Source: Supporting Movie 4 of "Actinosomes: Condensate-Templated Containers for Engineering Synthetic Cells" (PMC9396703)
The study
A cell-free, test-tube study with no living cells. The authors mix purified rabbit skeletal muscle actin with the positively charged polypeptide polylysine, then add nucleotides (ATP, GTP or both), so that polylysine and nucleotides form liquid-like droplets (condensates). They then add a hypertonic buffer with magnesium and KCl, which allows actin to polymerise, and follow the droplets under the microscope.

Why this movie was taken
It is one of a series in which total nucleotide is held at 5.4 mM while the GTP share, R = [GTP]/([GTP] + [ATP]), is varied. This one is the R = 1 case: only GTP was added. Green is FITC-labelled polylysine; red is fluorescently labelled actin (most likely ATTO-532); overlap looks yellow to orange. Epifluorescence, two-colour overlay, single panel. The printed clock runs from 0 to 600 s over 121 frames, about 5 s apart. Scale bar 3 µm. The exact delay between buffer addition and 0 s is not stated.

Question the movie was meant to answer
Do the shape of the condensate and the distribution of polylysine and actin change over 10 min when only GTP is supplied, and if so, how?

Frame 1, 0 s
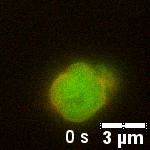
Polylysine, a polycation, and GTP, a polyanion, attract each other and separate from solution as a dense, liquid-like condensate. Actin, which carries net negative charge, can bind polylysine and join it. Magnesium and KCl should push actin monomers toward filaments, while the added salt also screens the charges holding the droplet together. Actin normally binds ATP; GTP can occupy the same cleft but generally binds more weakly. With only GTP added, the experiment asks whether actin still assembles and reshapes the droplet, or whether polylysine and actin stay where they are.

At 0 s the condensate is already organised. Polylysine fills a body about 4 µm across, while the relative actin signal rises toward an uneven rim, strongest on two opposite flanks and in a small actin-rich body attached to one of them. Actin therefore seems to favour the interface, though out-of-focus light and any offset between channels could exaggerate the rim. The outline is lobed, whereas a free liquid droplet should round up under surface tension; an actin-rich shell probably resists this, or the lobes are droplets caught in incomplete fusion. No filaments are resolved, so the frame cannot say whether the rim actin is polymerised. Because buffer was added before the clock started, some of this arrangement may already be a response to it.

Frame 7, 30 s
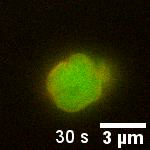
The condensate keeps its organisation for these 30 s: polylysine still fills the body, and relative actin signal is still highest at the uneven rim and in the small attached body. The whole assembly moves by about 0.6 µm, nearly all within the first 20 s, and then almost stops. A free particle this size in water should wander by more than a micrometre every 5 s, so a brief flow, stage drift or settling on the glass fits better than free diffusion. The attached body travels with the main one and turns slightly with it, so the two are probably physically joined rather than merely overlapping in projection. Nothing here requires actin to generate force.

The lobes and the notch between them also persist. In other work, polylysine-heparin droplets of 3 µm radius fuse in about 30 ms (PMC8514506), so unimpeded fusion now looks unlikely here. An actin-rich skin or a gel-like interior probably holds the outline, though whether that actin is filamentous remains unresolved. Rim actin varies slightly between frames without a sustained trend, so with GTP alone there is no visible redistribution yet.

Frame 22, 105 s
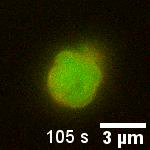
The condensate turns nearly as a solid unit, by roughly 35° over these 75 s. The protruding lobe, the attached actin-rich body and the strongest part of the actin rim all swing the same way around the centre, so the apparent shift of actin along the rim is mostly rotation. This strengthens the case that the small body is physically attached. It also argues that part of the rim's unevenness is real, since a fixed offset between channels would not turn with the condensate.

Thermal motion could rotate a free particle this size in water by this much or more, so neither flow nor actin-generated force is required. Yet the centre moves only about 0.3 µm where a free particle should cover several micrometres, so something, probably contact with the glass, already restrains it while leaving it able to pivot. The free notch beside the lobe keeps its depth of about 0.24 µm while the condensate turns, which fits a stiff skin or gel-like interior. Polylysine still fills the body and no filaments are resolved, so GTP alone produces no clear redistribution yet.

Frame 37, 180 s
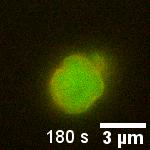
The condensate still behaves as one stiff, structured particle rather than a relaxing liquid, and it now reverses its turn. After reaching its furthest point near 125 s it swings back by about 30° by 155 s, then recovers some 10° by 180 s, leaving a net backward turn of about 15°. The lobe, attached body and actin-bright flank move together throughout. Rocking of this kind fits thermal motion or weak flow acting on a body that is held but can pivot; nothing here requires actin to generate force. The free notch beside the lobe keeps the same depth while the condensate rocks, so surface tension is not filling it.

The attached body now separates into a polylysine-rich spot beside an actin-rich patch. It is therefore probably a small condensate with its own uneven actin coat, stuck to the larger one without merging. Actin-rich surfaces may block coalescence, though a gelled interior would do the same. Polylysine still fills the main body and actin stays biased to its rim, with no resolved filaments.

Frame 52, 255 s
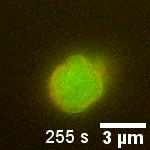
The condensate stays in place and keeps its architecture, but it rocks rather than stopping. Its centre shows almost no net shift over these 75 s, while the lobe and attached body turn together back and forth within about 15°, ending roughly 10° behind. A free particle about 4 µm across in water should travel by micrometres and turn by tens of degrees every few seconds, so restraint continues. Polycationic polylysine sticks readily to negatively charged glass, so the condensate is probably tethered to the coverslip through a small or flexible contact, though the contact itself is not visible.

The lobe and its notches persist, and the small condensate remains attached without merging, so a solid-like skin or interior still fits better than a freely flowing liquid. Actin stays biased to the same flank and to the patch beside the small condensate. The background begins to rise in both labels from about 200 s, while polylysine and actin signal in the condensate, measured above that background, stays level and its area does not shrink. That favours added out-of-focus material over bleaching, display rescaling or loss of material from this condensate. GTP alone still gives no clear redistribution or resolved filaments.

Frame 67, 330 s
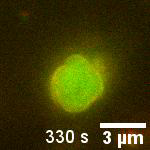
The condensate remains held in place while other material gathers around it. Its centre barely shifts and it turns only a few degrees, yet a blurred actin-rich body enters the nearby field from about 290 s and stays, and a small particle appears farther away at 325-330 s. This contrast supports local tethering, probably to the glass. The small particle's actin and polylysine signals are separated, most simply because it moved between the two exposures, so this need not be true demixing.

The lobe and its free notch keep their shape, so the main condensate still does not round up. The small attached condensate stands out at 270-300 s, then fades into a haze by about 315 s. Slow merging could do this, but a change of tilt or focus, or light from the out-of-focus neighbours, is equally plausible.

Polylysine still fills the body and actin remains strongest on the same flank, but actin signal inside the condensate rises by about 10% from 265 s onward, polylysine by less than 5%. The more thinly coated flank gains too. Some actin may be joining from the surroundings; because the rise accompanies the actin-rich neighbours, stray out-of-focus light could also produce it. No filaments are resolved.

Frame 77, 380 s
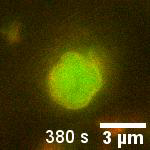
The condensate still holds a non-spherical shape. The lobe and the free notch beside it keep the same outline to within a few hundredths of a micrometre, and the small attached condensate remains as a hazy bump, with an actin patch glimpsed again at 380 s. A liquid would have relaxed, so a gelled interior or stiff actin-rich skin remains the better fit.

The assembly shifts only about 0.25 µm and turns about 10° as a unit, while a small body moves in and out nearby, consistent with tethering through a contact that lets it pivot. That body's actin and polylysine signals are separate at 370 s but overlap more by 380 s, supporting motion between exposures. Some neighbours look relatively richer in actin, perhaps because smaller condensates have more surface per volume, though defocus prevents a firm comparison.

Polylysine still fills the main body with actin biased to its rim. The thinly coated flank continues to gain actin relative to polylysine, about 10% in all since the start, while the bright flank changes less, so the coat becomes slightly more even. Recruitment of actin or haze from the actin-rich neighbours could explain this; no filaments are resolved.

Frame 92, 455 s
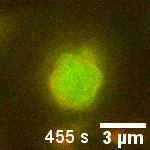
The condensate pivots about 10-15° as one stiff unit, mostly after 430 s, while its centre barely moves. The lobe, the small attached condensate and the flat face on the far side all swing the same way, and the actin-rich flank moves round with them. The stronger actin signal on the adjoining part of the rim at 455 s is therefore probably mostly rotation, though slight defocus by then prevents ruling out a small local gain. Turning without travelling suggests a small or flexible contact with the glass, loose enough for thermal motion or flow to pivot the body.

The small condensate again shows as a distinct bump with its own actin, still unmerged, so the barrier to fusion persists. Another polylysine- and actin-containing body passes nearby around 420 s, then leaves, showing that untethered material remains mobile.

Polylysine still fills the main body, actin stays biased to its rim, and no filaments are resolved: with GTP alone, the organisation holds.

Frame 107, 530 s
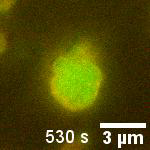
The condensate stays pinned and stiff, with GTP alone still producing no large reorganisation. It holds its orientation until about 495 s and then pivots by some 10° by 525 s, while its centre barely moves. The lobe, the small attached condensate and the actin-rich flank turn together, so most of the apparent spread of actin along the rim is again rotation. The opposite, flatter flank carries a thin actin edge throughout the interval; relative to polylysine its actin does not change, so its clearer look at 530 s is not evidence of recruitment.

The small condensate projects more clearly from about 470 s, the opposite of what surface tension would do if the two were fusing. Tilt bringing it into profile is the simplest cause; growth by capturing material cannot be excluded. The lobe and its free notch keep their shape.

From about 480 s, other bodies containing both polylysine and actin appear nearby, so untethered condensates remain mobile. None visibly docks or fuses.

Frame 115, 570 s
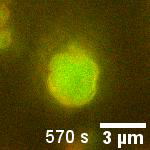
The condensate keeps polylysine in its body and actin at its rim, so GTP alone still produces no large reorganisation. Actin remains strongest on the same broad flank, and the thinner edge on the opposite flank persists and looks crisper by 570 s. Actin on both flanks is hard to explain by a simple channel offset, so it supports an uneven interfacial coat. The crisper edge probably reflects better focus there rather than recruitment, because its actin relative to polylysine is unchanged; no filaments are resolved.

The small attached condensate fades into a broad haze and projects less. Slow fusion could do this, but it has faded and returned before, so tilt or defocus remains more likely. This also weakens any case for its growth. The free notch beside the lobe keeps its depth, so the main outline is not relaxing.

The main body shifts only about 0.25 µm, consistent with tethering. Two neighbours with polylysine interiors and actin-rich edges come to lie side by side without visibly merging; their similar layout suggests interfacial actin is not unique to this condensate. They move about 0.5 µm between 565 and 570 s while the main condensate moves about 0.1 µm, so they are not fixed to it.

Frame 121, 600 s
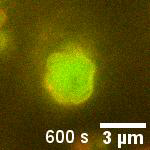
The condensate ends the 10 min still lobed, with polylysine throughout its body and actin strongest on the same flank. The lobe and its free notch remain as they were. The small attached condensate is still only a haze, so its partial merging late on cannot be excluded. The brightest actin spot on the flank flickers between frames without sustained gain. The body shifts only about 0.2 µm, and the two neighbours shift sideways by a similar amount, so stage drift or a common flow may account for this. The neighbours stay side by side, still separate.

With GTP alone, then, the movie shows pivoting and drift but no lasting change of shape. Polylysine stays in place and actin stays at the rim, apart from a modest gain of actin signal in the body and on the thinly coated flank since about 265-380 s, which recruitment or out-of-focus light could explain. Weak support of actin assembly by GTP could account for so little change. So could a stiff interior, or an actin coat that assembled before the clock started: in other work, polylysine coacervates themselves speed actin assembly and place filaments at their edge (PMC9961026). Filaments were never resolved, so separating these needs the ATP-containing conditions or a direct polymerisation assay.

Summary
Polylysine and GTP, oppositely charged, form a dense condensate, and negatively charged actin joins it. This condensate is already organised at 0 s: polylysine fills a lobed body about 4 µm across, actin is relatively enriched on parts of the rim, and a small condensate with its own actin is attached. The lobe and the free notch beside it (about 0.24 µm deep) hold their shape for the whole 10 min instead of rounding up, which suggests a stiff actin-rich skin or a gelled interior. The attached condensate fades and returns, probably through tilt or defocus. The assembly turns as one unit: forward about 35° by 105 s, back about 30° between 125 and 155 s, then after smaller rocking forward about 40° from 330 s to the end, roughly 50° in all. After a 0.6 µm shift in the first 20 s the centre wanders far less than a free particle would, so the body is probably tethered to glass and pivots there. Neighbouring material gathers from about 290 s, and two neighbours lie side by side unmerged to 600 s. No filaments are resolved.

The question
With GTP alone, shape does not change lastingly and polylysine stays throughout the body. Actin stays biased to the same parts of the rim, and its pattern follows the turning condensate to within about 6°, so a channel offset does not produce it. One small change does last: between about 265 and 380 s actin signal inside the condensate rises by about 15% above background (polylysine about 5%), and the thinly coated flank gains more than the bright one. Actin recruitment could explain this; so could out-of-focus light from actin-rich neighbours arriving then. It is slight beside one companion movie of the series, where a round droplet gains an actin-bright coat and crumples over about 20 min. The movie answers the question partly: only one condensate is followed, the attached condensate may have partly merged by 600 s, and changes before 0 s are unseen.

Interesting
1. Fusion seems arrested. The lobe and attached condensate persist for minutes, whereas polylysine-heparin droplets in other work fuse in tens of milliseconds (PMC8514506), perhaps because actin stiffens the surface or the interior gels. Confidence is moderate. Photobleach polylysine and actin separately, and bring droplets together with optical tweezers, with and without actin.

2. Actin lies at the interface without added ATP. It could be adsorbed monomer, or filaments formed before 0 s, perhaps using residual ATP carried on the purified actin; polylysine coacervates are known to speed actin assembly and collect filaments at their edge (PMC9961026). I am moderately sure of the enrichment and unsure of its state. Image before buffer addition with confocal and corrected channel registration, compare phalloidin staining with latrunculin treatment, and measure bound nucleotide.

3. Background signal of both labels rises in two stages, from about 200 to 280 s and again after about 450 s. The condensate does not dim or visibly shrink meanwhile, and background and condensate do not rise in proportion, so bleaching with display rescaling or loss of material from this condensate is unlikely. Neighbours drifting in above or below focus are the simplest cause; release of protein from other condensates by salt remains possible, with low confidence. Quantify raw intensities with confocal sectioning, and spin out the condensates at several times to measure both proteins in the supernatant, with and without added salt.

